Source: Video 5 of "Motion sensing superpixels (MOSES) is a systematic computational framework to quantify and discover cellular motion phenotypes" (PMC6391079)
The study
The authors present software that divides the first frame of a time-lapse into small regions (superpixels), tracks them by optical flow and links neighbours into a mesh, to measure single-cell and collective motion.

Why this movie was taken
It reanalyses published movies (Malinverno et al., 2017) of human MCF-10A epithelial monolayers. Top row (Supp. Movie 3): control cells. Bottom row (Supp. Movie 7): cells with doxycycline-inducible RAB5A. Left: original greyscale movie; the paper does not state the imaging mode. Middle: the same image with computed arrows: red, local velocity; green, mesh strain vector (sum of displacements from a superpixel to its linked neighbours); large blue, global mean velocity; large black, global mean mesh strain. Right: the mesh, in black. Arrows and mesh are computed overlays, not cell structures. Each row has its own clock: top 00:10 to 42:30 h, bottom 00:05 to 11:55 h. Scale bar 100 µm.

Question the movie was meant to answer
How do velocity vectors and mesh strain vectors each behave over time as measures of collective motion?

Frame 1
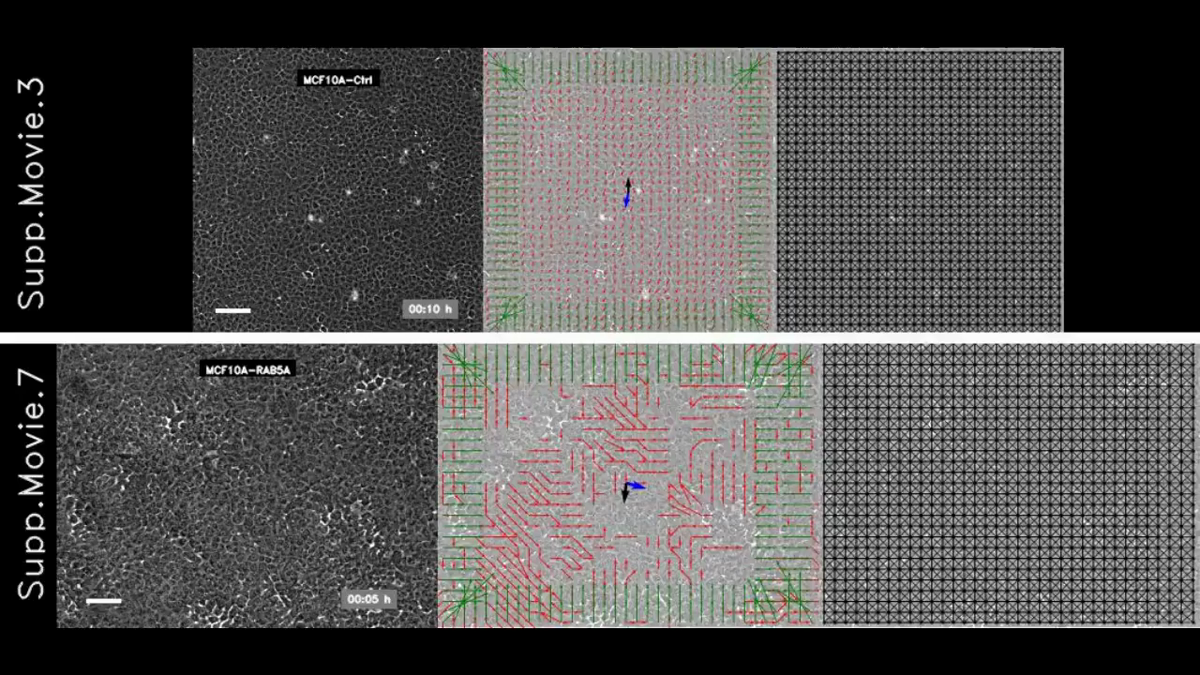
Each row shows a confluent sheet of MCF-10A cells, a non-tumorigenic human mammary epithelial line. Neighbours are coupled through cadherin junctions linked to contractile actomyosin, while each cell can also pull on its substrate. In dense epithelia, crowding and adhesion usually jam the sheet: cells jiggle but seldom pass one another. RAB5A is a small GTPase of early endosomes. In earlier work on dense mammary sheets, raising it drove EGF receptor into endosomes, prolonged ERK1/2 and WAVE2 signalling, enhanced lamellipodia and restored flock-like motion (PMC10156599). The comparison asks whether neighbours travel together, and whether velocity or accumulated mesh strain captures that better.

Both sheets are already closed, with no free edge to invade. Control cells form a tight polygonal mosaic with scattered bright cells, possibly rounded for division or dying. Their short velocity arrows point nearly the same way across the field, which could be slight stage drift rather than migration. The RAB5A sheet has patches of bright-bordered cells, and its arrow headings differ between regions. Its longer arrows do not mean faster cells, because lengths seem to be rescaled in each frame and cells move only about 2 µm in this interval; no coordinated group can be recognised yet. Both meshes remain regular because displacement has barely accumulated; the strain arrows around the margins reflect missing outer neighbours, not stretched tissue.

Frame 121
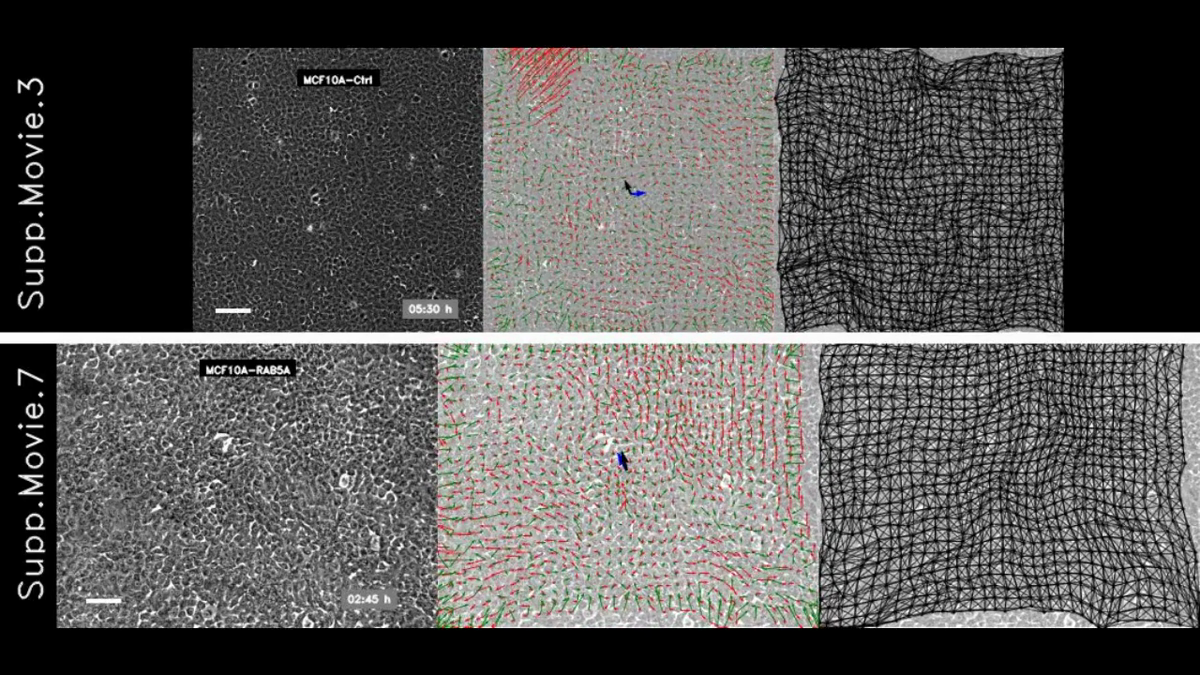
The RAB5A sheet is starting to flow as regional streams, while control cells still mostly jostle in place. RAB5A cells made little net progress for most of the first hour; then most of the field set off up the field at roughly 30 µm/h while the left side turned diagonally. The RAB5A mesh bends in broad, smooth waves many cells wide, so neighbours have been carried together. Its lower and right margins have moved inward by about 30 to 50 µm with no gap opening, as cells outside the field follow. This fits RAB5A-driven junction turnover and aligned protrusions, though neither is visible here. Cell borders brightened across the whole sheet within the first hour, perhaps partly through focus or illumination, so the early bright-bordered patches no longer stand out. A few large bright cells, perhaps rounding or extruding, have appeared.

Over twice that time, the control mosaic stays tightly packed and its mesh develops finer wrinkles, as expected of a largely jammed sheet. Its initially uniform arrows did not persist, which supports drift. The brief burst of long arrows near one corner is a tracking error, because cells there moved only about 1 µm, like the rest of the sheet.

The RAB5A mean velocity turned repeatedly before pointing nearly along the mean strain. Strain, which sums displacement, changed direction more gradually in both sheets.

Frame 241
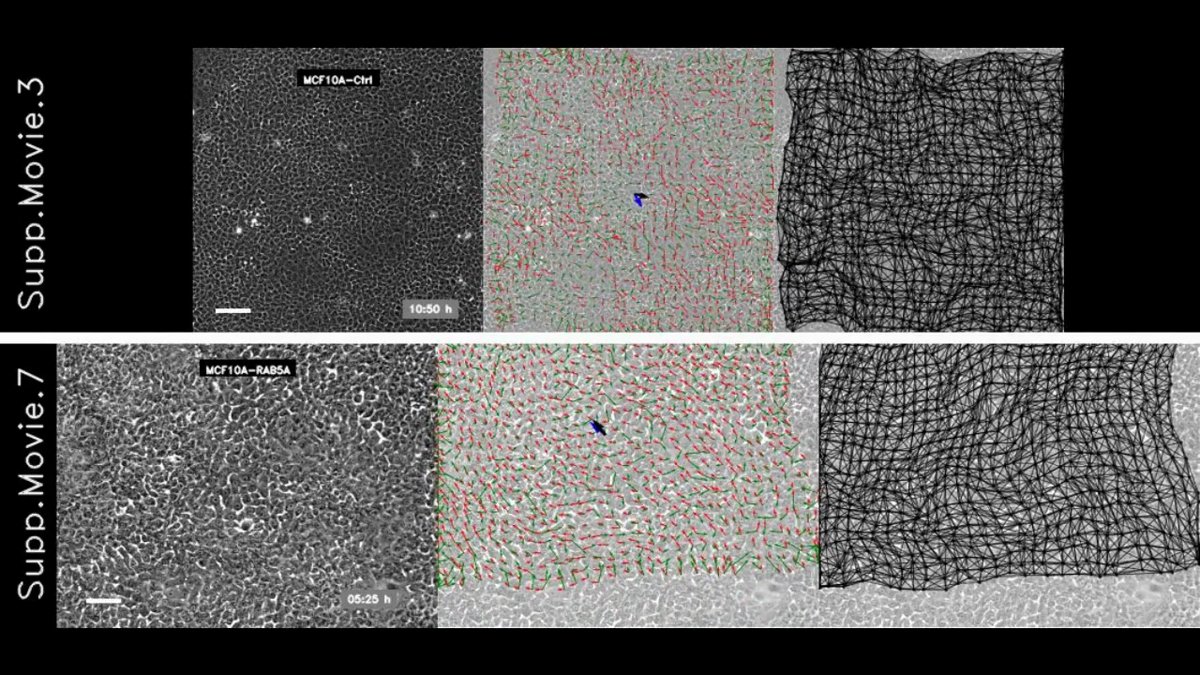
The RAB5A streams have merged into one flock: cells that were heading in regional directions now share a single diagonal heading, and their speed has roughly doubled to about 70 µm/h. The lower margin of the tracked patch has advanced roughly 100 µm in 2 h 40 min, several cell diameters, and its lagging corners have largely caught up, while untracked cells follow behind with no gap. Such persistence argues against random jostling. Cells probably keep aligning their protrusions with their neighbours' motion, as in earlier work on RAB5A. The mesh still buckles, so speeds differ locally, though its crowding along the edge the cells are leaving through may partly reflect tracks stopping at the field boundary. One of the large bright cells rode about 100 µm with its neighbours while it dimmed, so it probably flattened or shifted in height rather than being left behind. A new bright-rimmed cell stands out mid-sheet at 05:25.

Control cells remain caged: over twice the time their mesh tangles finely but its margins barely move. Their mean velocity keeps reversing, while mean strain turns and then holds its direction. In the RAB5A sheet, the two averages largely share one axis, as expected of sustained flow. The earlier control corner burst vanished within 50 min, consistent with a tracking error.

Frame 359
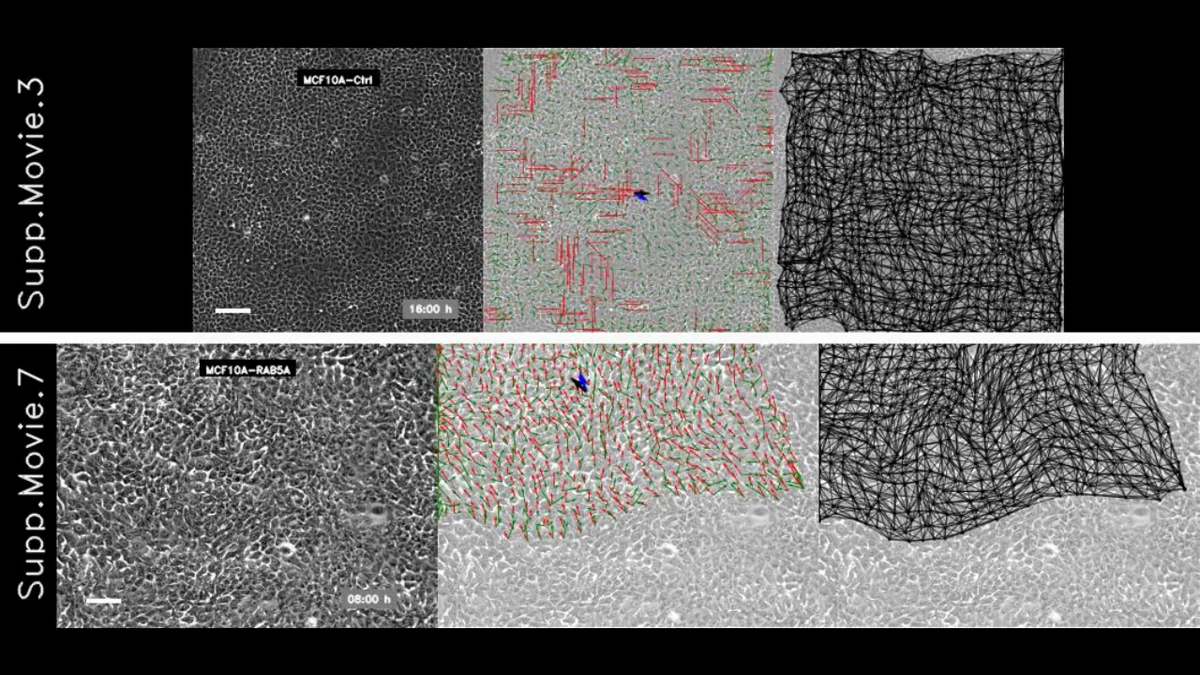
The RAB5A flock keeps flowing, at about 80 µm/h with almost all cells aligned, and has gained ground fastest on the right: the margin of tracked cells there moved about 200 µm up the field in just over 2.5 h, versus roughly 150 µm around the lagging bulge to the left. A large pale patch, perhaps one spread cell, travels just behind it at a similar pace, so untracked cells really are being carried along. Uneven speed shears neighbouring regions, folding the mesh into deeper waves without opening the sheet. Junctions probably transmit motion while still letting cells slide or rearrange. The heading has steepened, and mean velocity has parted slightly from mean strain, which retains the older history.

Control cells remain caged, their mesh margins nearly fixed over 5 h. The long, straight velocity arrows at 16:00 h do not mark new streams: such arrows tend to appear when the sheet is nearly still, probably because lengths are rescaled in each frame, so a small step by a few points is drawn large. Mean velocity swung repeatedly, while mean strain largely held its direction, as expected of a summed measure.

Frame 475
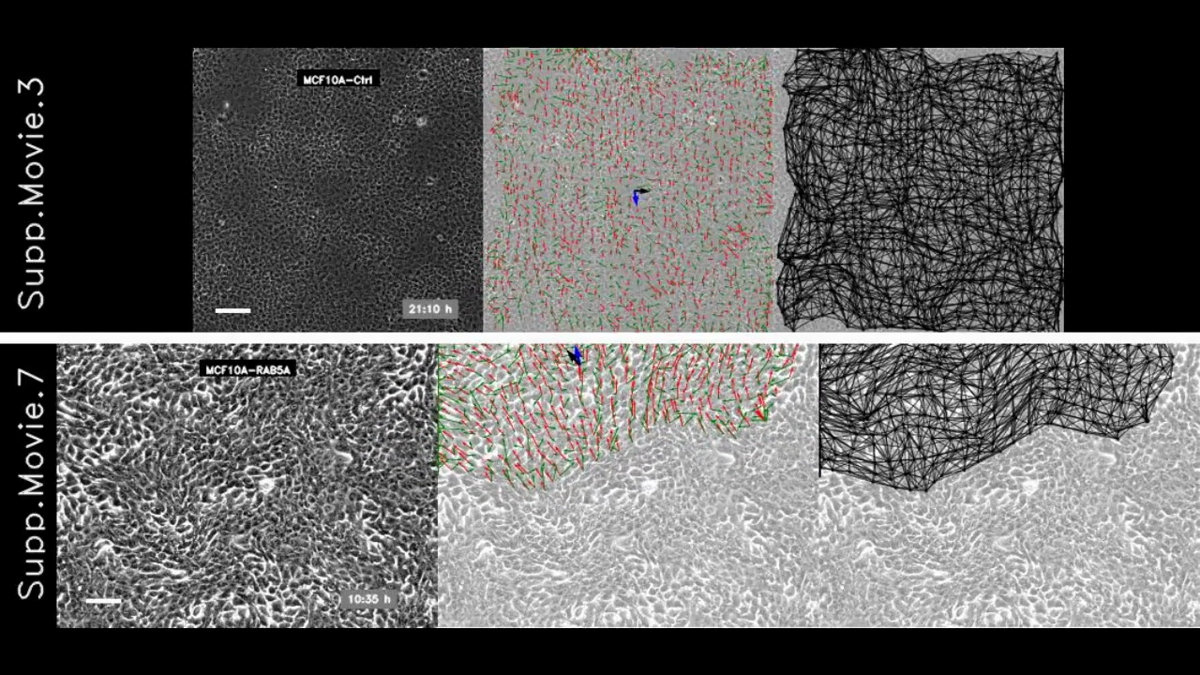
The RAB5A flock is still flowing at over 70 µm/h and has not re-jammed: over 2 h 35 min, a bright cell just behind the tracked patch travelled nearly 200 µm on a steep, slightly oblique path. On the way it changed from a bright rim around a dark centre to a compact, evenly bright body by about 10:05, so it has probably rounded up while staying in the flock. The nearby pale patch moves with the flow and narrows to a thin bright crescent; if it is one spread cell, it may have retracted. The left bulge advances about 150 µm and the right corner more, so a steep, compressed band between them probably marks shear between faster and slower cells. Behind the patch, elongated cells now form curved rows, suggesting that shape aligns with local flow. No gap opens, so junctions probably remodel without letting go.

Control cells stay caged, with almost fixed margins and slightly more tangling. Their mean velocity swings up, sideways and finally down, while mean strain holds steady. The long straight arrows at 17:40 and 18:30 h again appear to be small steps drawn large. The dense corner burst at 18:10 h is a tracking failure, because the cells there moved less than 1 µm.

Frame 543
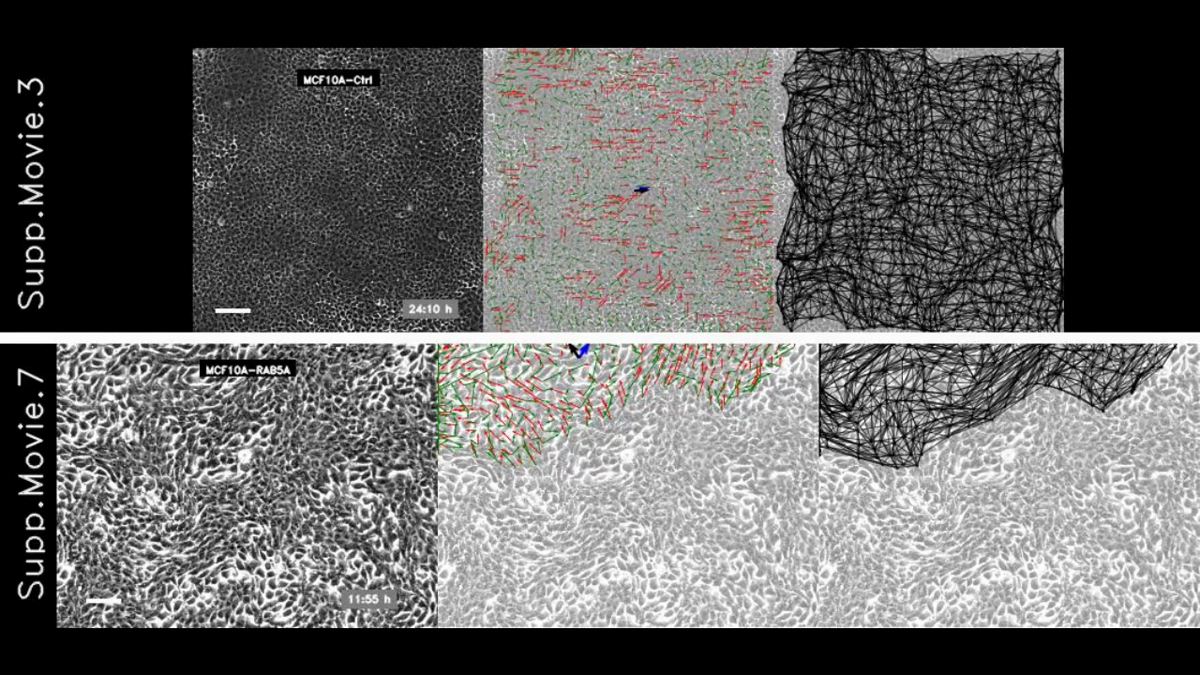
The RAB5A sheet keeps flowing to the end of its record, which stops at 11:55, with no sign of re-jamming. In 80 minutes the bright cell behind the tracked patch moved about 110 µm at a fairly even pace, its path tilting from steep to diagonal. The large, bright-bordered cells beside it travelled with it, so neighbours move as a group. That cell has been compact and bright for nearly 2 h, long for mitotic rounding, so it may be dying or loosely attached. The crescent to its right faded from view. Bright borders have spread through much of the sheet.

The left bulge of the mesh crumples and its velocity arrows lose alignment, although its margin still advances about 75 µm. The cells there still stream together on a diagonal, while those to the right head almost straight up, so the scattered arrows mostly reflect failing tracks. The final mean velocity diverges from mean strain, but few tracked cells remain clear of the field edge.

Control cells remain caged. Just before 24:10 h, bright borders begin to appear along the lower and left margins. Mean velocity swings down, up, left and then right, while strain points steadily one way. Long straight arrows appear when the sheet is nearly still.

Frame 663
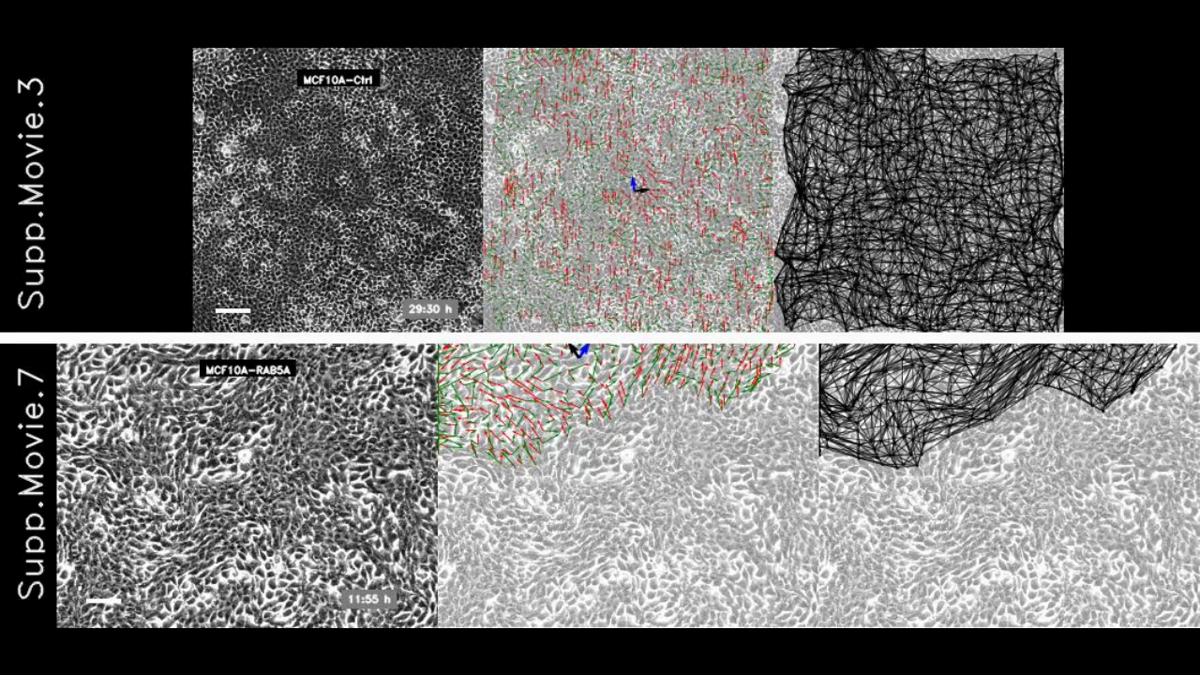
The control sheet stays caged but changes texture: cells that formed an evenly dark mosaic now show bright borders in patches many cells wide. These spread from the lower and left margins, are strong along the lower margin by 26:00 h, and reach the interior by 29:30 h. The patches build up over hours while the mesh margins hardly shift, so this looks more like cells changing in place than bright cells migrating in. Groups of cells have probably changed height or curvature at their borders, perhaps as crowding or contractile tension varies; gradual focus or illumination drift could contribute. A few very bright spots in the upper-left patch may be rounded or dying cells.

Most velocity arrows now lie along one axis, and their mean flips down, up, then down and up again without matching displacement. The whole field shifts together by a micrometre or two and back, so these reversals reflect stage jitter at least as much as cell motion. Mean strain keeps its heading throughout. The RAB5A record has ended and its last frame is held, so its stillness is not jamming.

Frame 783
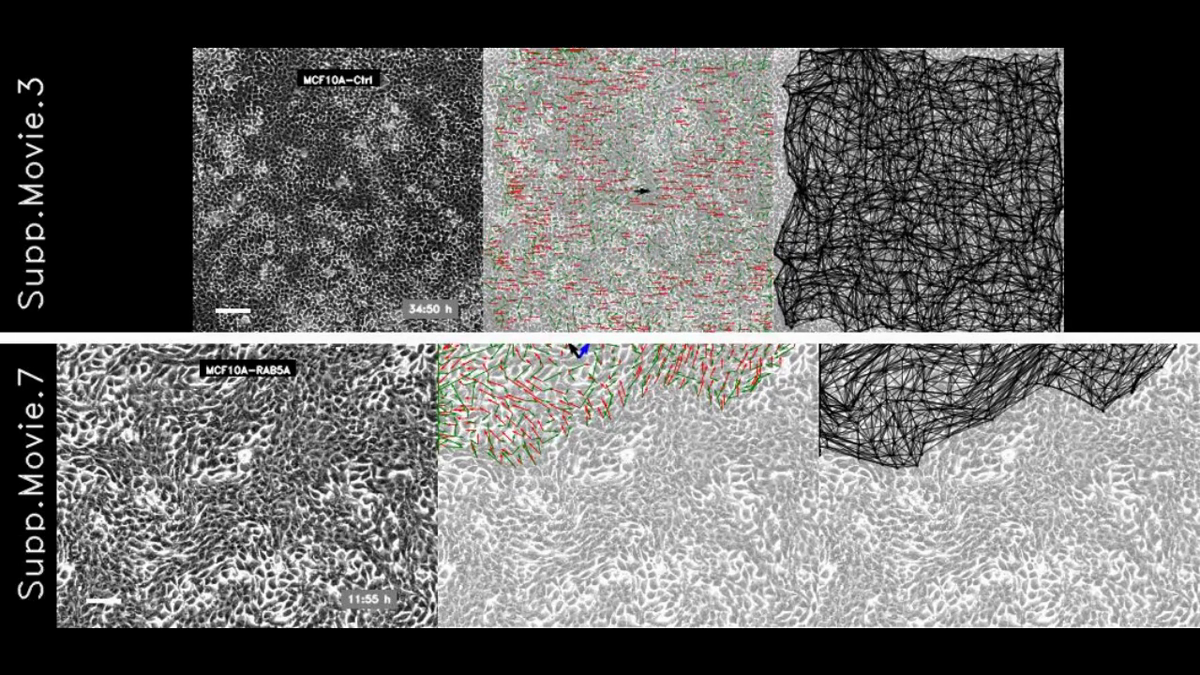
The control cells stay caged, and the bright-bordered texture reaches a plateau. The bright borders peak at about 32 to 33 h, then ease, so at 34:50 h they are about as extensive as at 29:30 h. Their distribution has shifted, weakening slightly along the left margin while strengthening in the middle and toward the upper right. Because these shifts take hours and leave the cells in place, neighbouring groups are probably changing height or border curvature out of step as local tension or crowding varies. Focus drift could add to this, though it should not easily produce such a patchy pattern. A pale, enlarged cell near the centre shows how tight the cage is: it moves no more than about a cell width in over 5 h and does not detach. RAB5A cells crossed about 100 µm in 80 minutes.

Mesh margins barely move, so cells still jostle without net transport. Mean velocity swings up, down, left, down and left again. A few arrows at 30:20 h span much of the field, yet the cells moved almost nothing in that interval, so these are probably tiny steps drawn large. Mean strain holds its heading. The RAB5A record remains held on its last frame.

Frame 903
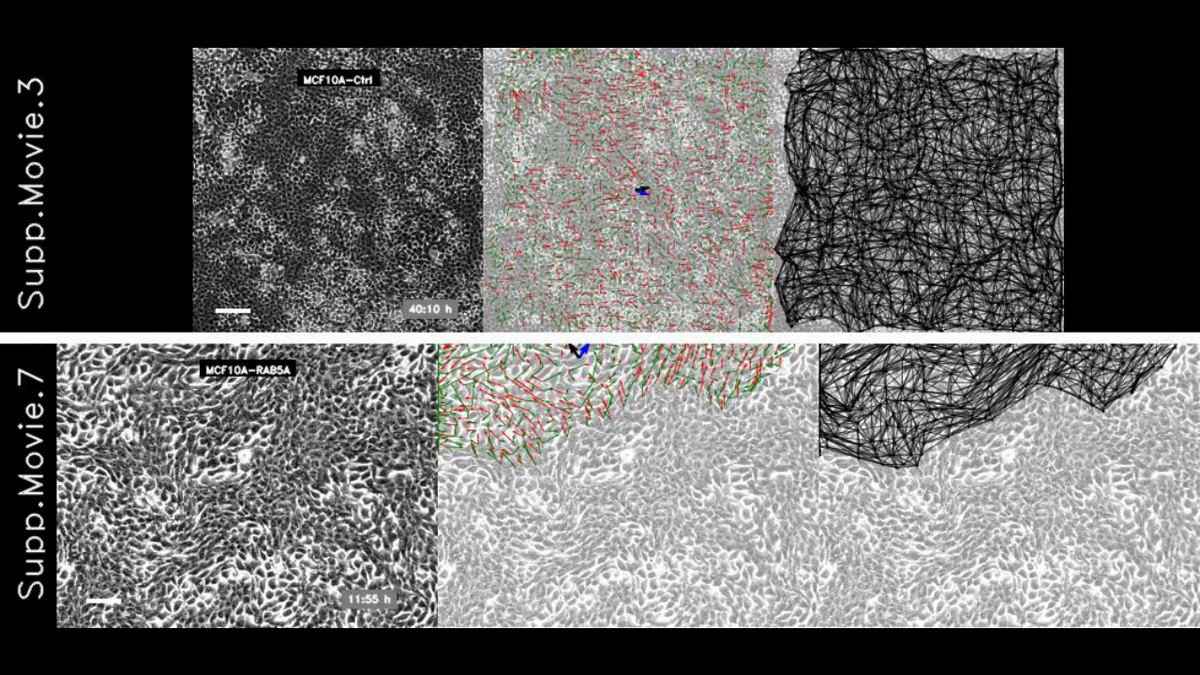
The control sheet stays caged, while its bright-bordered cells draw into fewer, more distinct clusters. Dark, even mosaic now spreads through the middle and right, whereas patches toward the upper left and upper right persist. Cells keep their places as this happens, so groups have probably relaxed or changed height or border curvature, although focus drift could contribute.

One cell left of centre, already pale at 34:50 h, becomes compact and very bright by 35:40 h, turns paler and broader for a time around 37:30 h, and is compact and bright again by 40:10 h. Over 4 h is long for mitotic rounding, so it may be dying or stalled in extrusion; no daughters appear. It shifts about a cell width at most, showing that even an abnormal cell stays held among its neighbours.

Mesh margins barely move. Mean velocity alternates roughly between up-right and down-left, while mean strain holds its heading, so this jostling still adds little net transport. The RAB5A record remains held.

